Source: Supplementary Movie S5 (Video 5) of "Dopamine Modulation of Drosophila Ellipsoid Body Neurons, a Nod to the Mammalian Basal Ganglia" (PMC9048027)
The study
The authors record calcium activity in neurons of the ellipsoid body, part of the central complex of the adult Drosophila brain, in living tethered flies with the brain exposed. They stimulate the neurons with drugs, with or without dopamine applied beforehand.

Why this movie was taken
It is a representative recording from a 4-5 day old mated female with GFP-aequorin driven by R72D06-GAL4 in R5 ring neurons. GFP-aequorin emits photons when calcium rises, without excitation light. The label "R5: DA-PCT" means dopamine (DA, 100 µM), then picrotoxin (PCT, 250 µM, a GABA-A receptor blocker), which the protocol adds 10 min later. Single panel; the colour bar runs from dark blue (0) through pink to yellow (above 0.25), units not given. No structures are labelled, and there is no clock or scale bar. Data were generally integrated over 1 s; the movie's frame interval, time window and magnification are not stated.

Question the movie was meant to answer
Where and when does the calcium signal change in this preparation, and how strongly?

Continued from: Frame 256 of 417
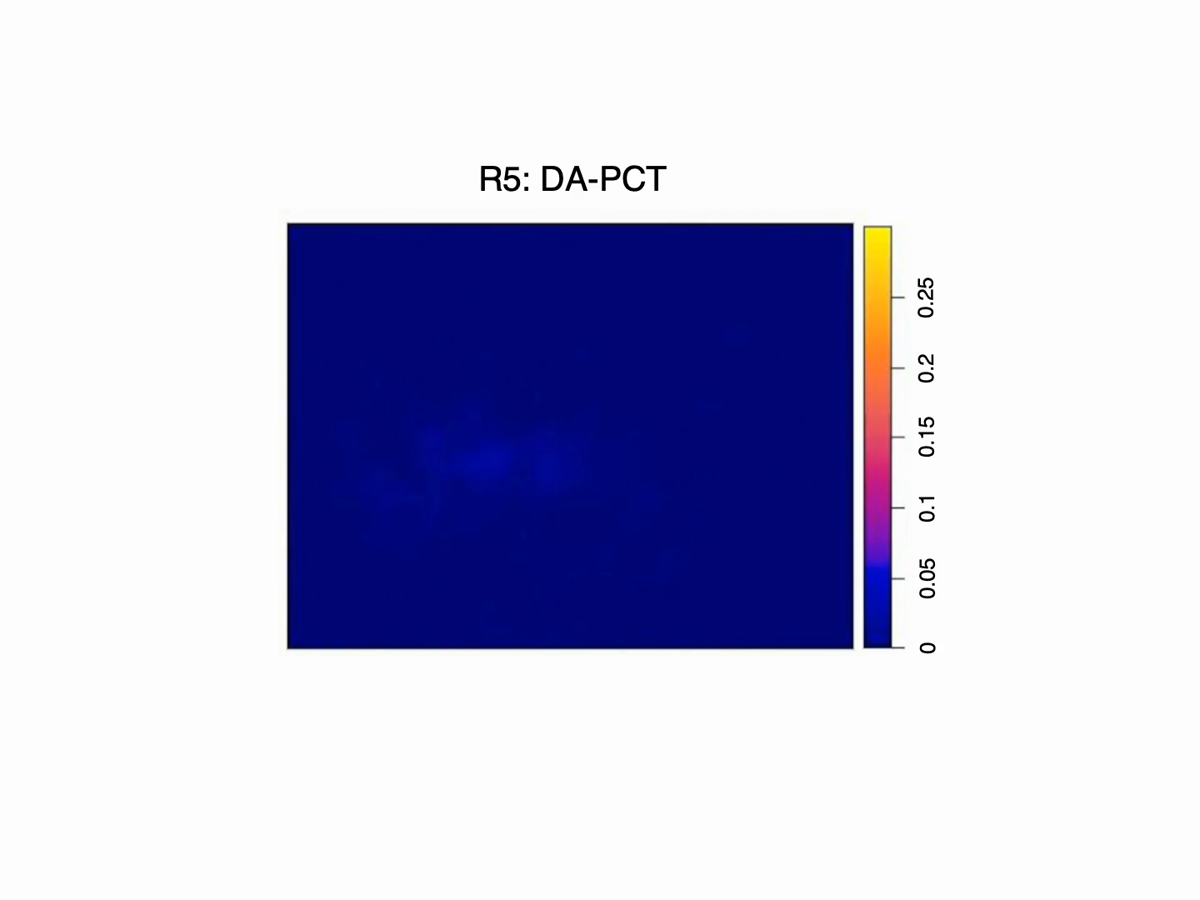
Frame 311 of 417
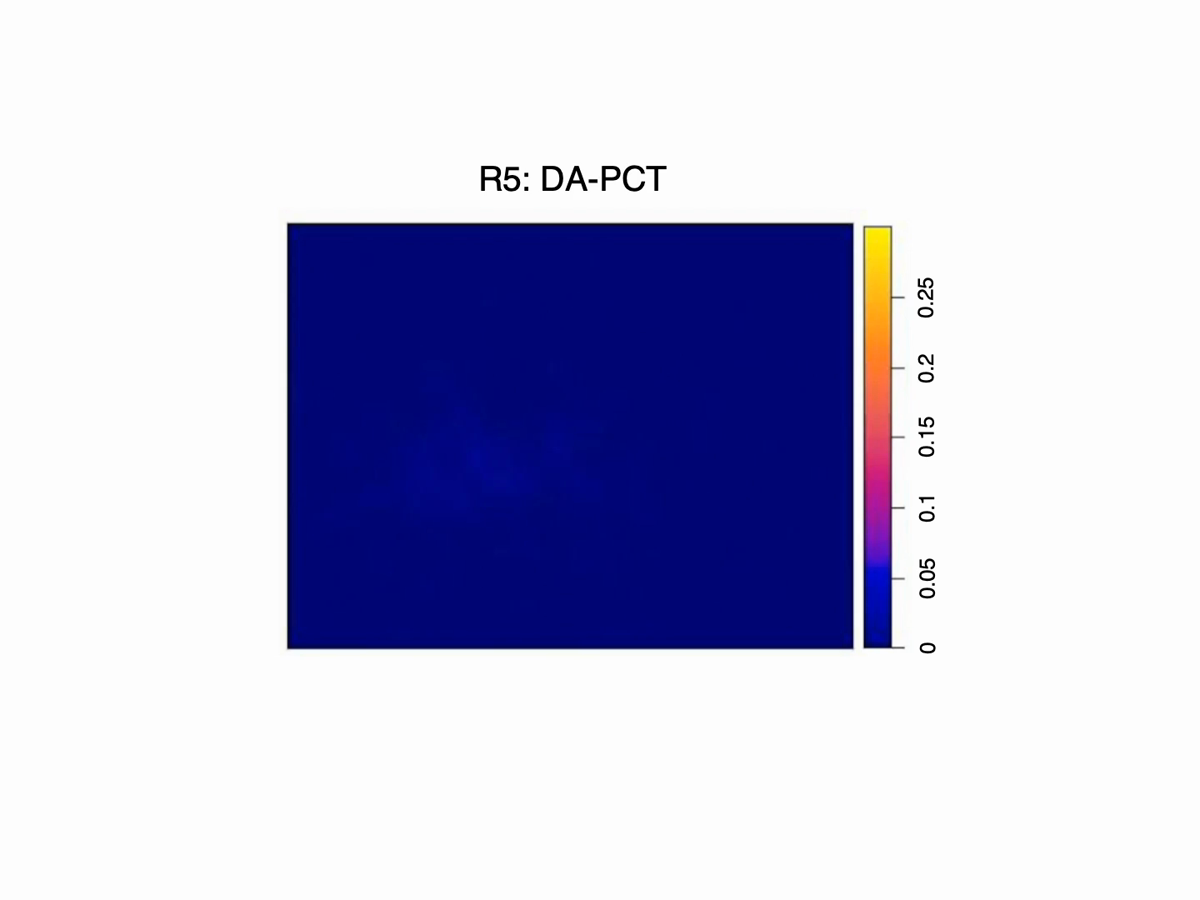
The R5 population sinks slowly toward rest, reaching its lowest central calcium level since activity moved there. The midline-side site of the patch nearer the old focus has one small rebound, to about 0.04 in the image of frames 266 to 270, and is already fading by frame 274. GFP-aequorin emission then stays near 0.02 and falls to just over 0.01 at frame 311, with the far patch weaker still; total central emission has dropped to about the level at the opening of the movie. Both sides have dimmed together over many images, so drive to the neurons has probably slackened. Gradual aequorin loss is also possible, though such weak emission should consume little.

When the patches join, as at frames 265, 283 and 293, they form a nearly straight band. An ellipsoid body viewed obliquely or fibres crossing the midline could look like this, but photons are too few to decide. The lateral site barely exceeds background. Nothing here resembles release from inhibition; whether dopamine limits it cannot be told from these frames.

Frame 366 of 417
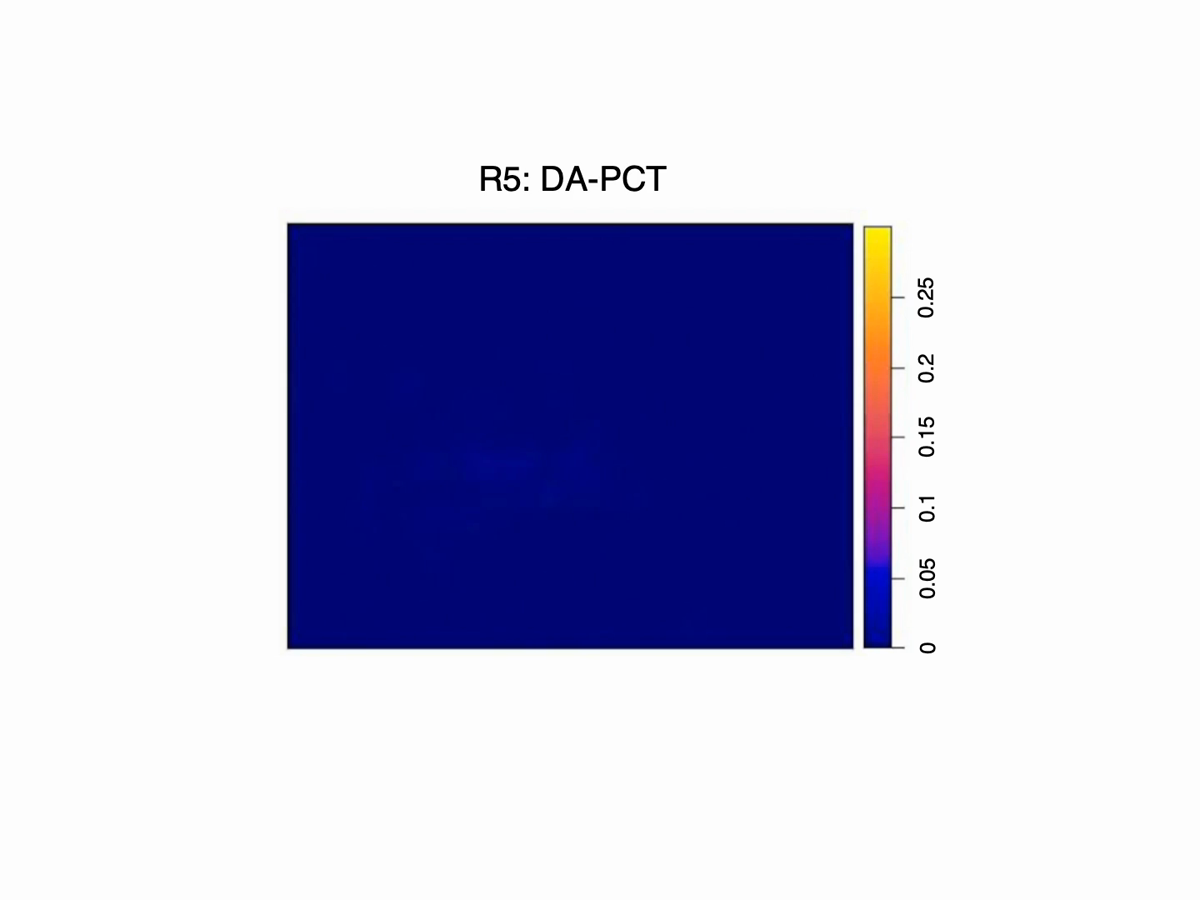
The R5 population stays near rest, with only a trace of calcium activity left in the central region and no new bout. GFP-aequorin emission slips from just over 0.01 to 0.01 or less at any point, and its central total falls by roughly another third, faintest in the image of frames 361 to 365; the slight recovery at frame 366 is within flicker. The lateral site can no longer be told from background.

The weak signal still gathers where the two patches were, so some basal calcium entry into R5 processes probably continues. Its outline changes from two patches to an arch, a trough and a band, too variable at these photon counts to reveal anatomy.

The long quiet fits neurons with little drive, and shows no sign of renewed release from inhibition. Lasting dopamine restraint, an earlier weak response that has run its course, or less usable aequorin all remain possible.

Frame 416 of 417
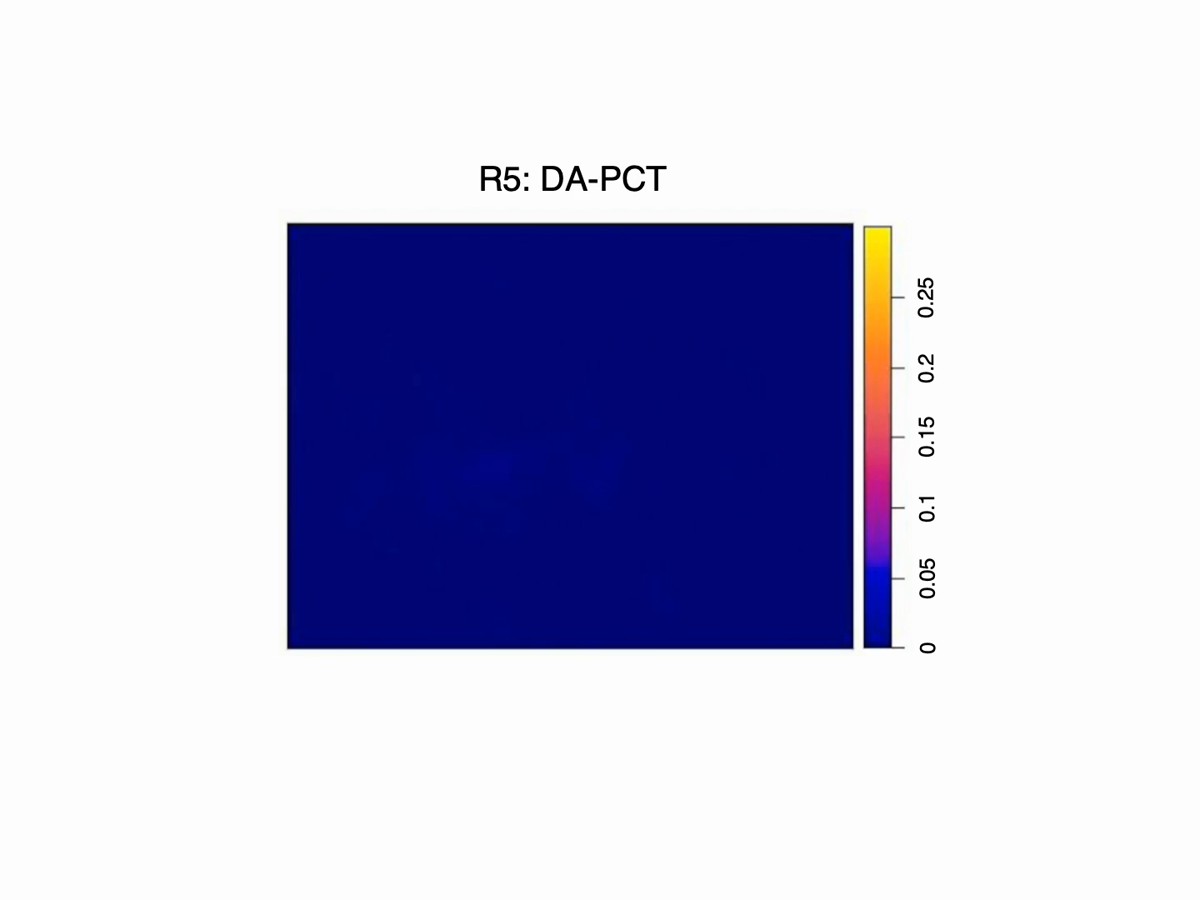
The R5 population ends the movie near rest, with no new calcium bout and no late release from inhibition. GFP-aequorin emission stays at or below 0.01 where the two central patches lay. The balance between them changes from image to image, within photon-count flicker, and the lateral site remains lost in background. Some R5 processes probably still admit a little calcium.

Over the whole movie, the brightest point was the early lateral site, at about 0.12 to 0.13; central points reached only about 0.06. Yet summed over its area, the central activity at its height, around frame 156, emitted nearly three times as much as the lateral site at its peak, then waned for the rest of the movie. So this may be a weak picrotoxin response that crested and ran down. In the same study's R5 recording with picrotoxin alone, activity follows the same order, one lateral site and then two central patches, but the centre climbs past 0.25. Restraint by dopamine would explain the difference, though that is one fly against another, with drug timing unmarked and remaining aequorin unmeasured.

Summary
R5 ring neurons are linked to sleep drive. In other work, they run from the superior bulb on each side to the ellipsoid body at the midline (PMC6278638), and many ring neurons release GABA and carry Rdl GABA receptors on their own axon terminals, where they can inhibit one another (PMC5511011). Picrotoxin blocks such receptors, while dopamine can alter excitability through G-protein-coupled receptors. GFP-aequorin reports the resulting calcium.

Here, one lateral site, probably a bulb though possibly a cell-body cluster, was active first: about 0.09 at frame 1, a plateau of 0.11 to 0.13 from frames 21 to 50, and a rebound at 61 to 70 before halving at 71. A very weak spot marked the mirrored place on the other side. Central activity built up from about frame 76, forming an arch around frames 91 to 106 and later two patches either side of the midline. Its total reached three and a half times the opening level by frames 96 to 115 and over four times at frame 156. No central point exceeded about 0.06. The patch nearer the lateral site stayed strongest, with a midline-side point bursting at frames 166 to 178 and 196 to 215, while the total declined to the opening level by about frame 310 and below it afterwards. Changing drive, inhibition and calcium clearance probably shaped this.

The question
Calcium changed first at one lateral site (frames 1 to 70), then across the central region, where it rose slowly, crested around frames 146 to 175 and waned. The brightest point, lateral, reached only half of the 0.25 mark; the central activity was dimmer at any point but, summed over its area, emitted nearly three times as much as the lateral site. Order and relative strength are clear; real timing and calcium concentration are not, and anatomy is unlabelled. In the study's R5 recording with picrotoxin alone, the sequence is the same, but the lateral site reaches about 0.2 and the central patches fuse and exceed 0.25, with roughly five times the summed emission. The weak central rise here therefore looks like a blunted picrotoxin response, consistent with dopamine limiting it. One fly per condition, unmarked drug arrival and unmeasured aequorin keep the cause unproven.

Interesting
First, activity moved from the lateral site to the centre between about frames 71 and 91, and the picrotoxin-only fly shows the same hand-over. The order is therefore unlikely to be chance; its cause is uncertain. Input compartments may respond before axon terminals, or different cells may be active. Registering emission to GFP anatomy and imaging single R5 cells with GCaMP would test this.

Second, the two central patches rose and declined on the same slow time course, yet their image-to-image changes were almost unrelated, and the near patch alone burst after frame 161. Shared slow drive or loss of inhibition, with local bursts on top, would fit. Photon noise could hide fast coupling, so confidence is low; correlating raw photon counts across flies would test it.

Third, the lateral site was more than ten times brighter than its mirrored partner, and the picrotoxin-only fly was also strongly one-sided. R5 cells may be recruited unevenly, but brain tilt, reporter level or drug access could explain it. Bilateral volumetric imaging, followed by saturating calcium to measure remaining aequorin on each side, would separate these.

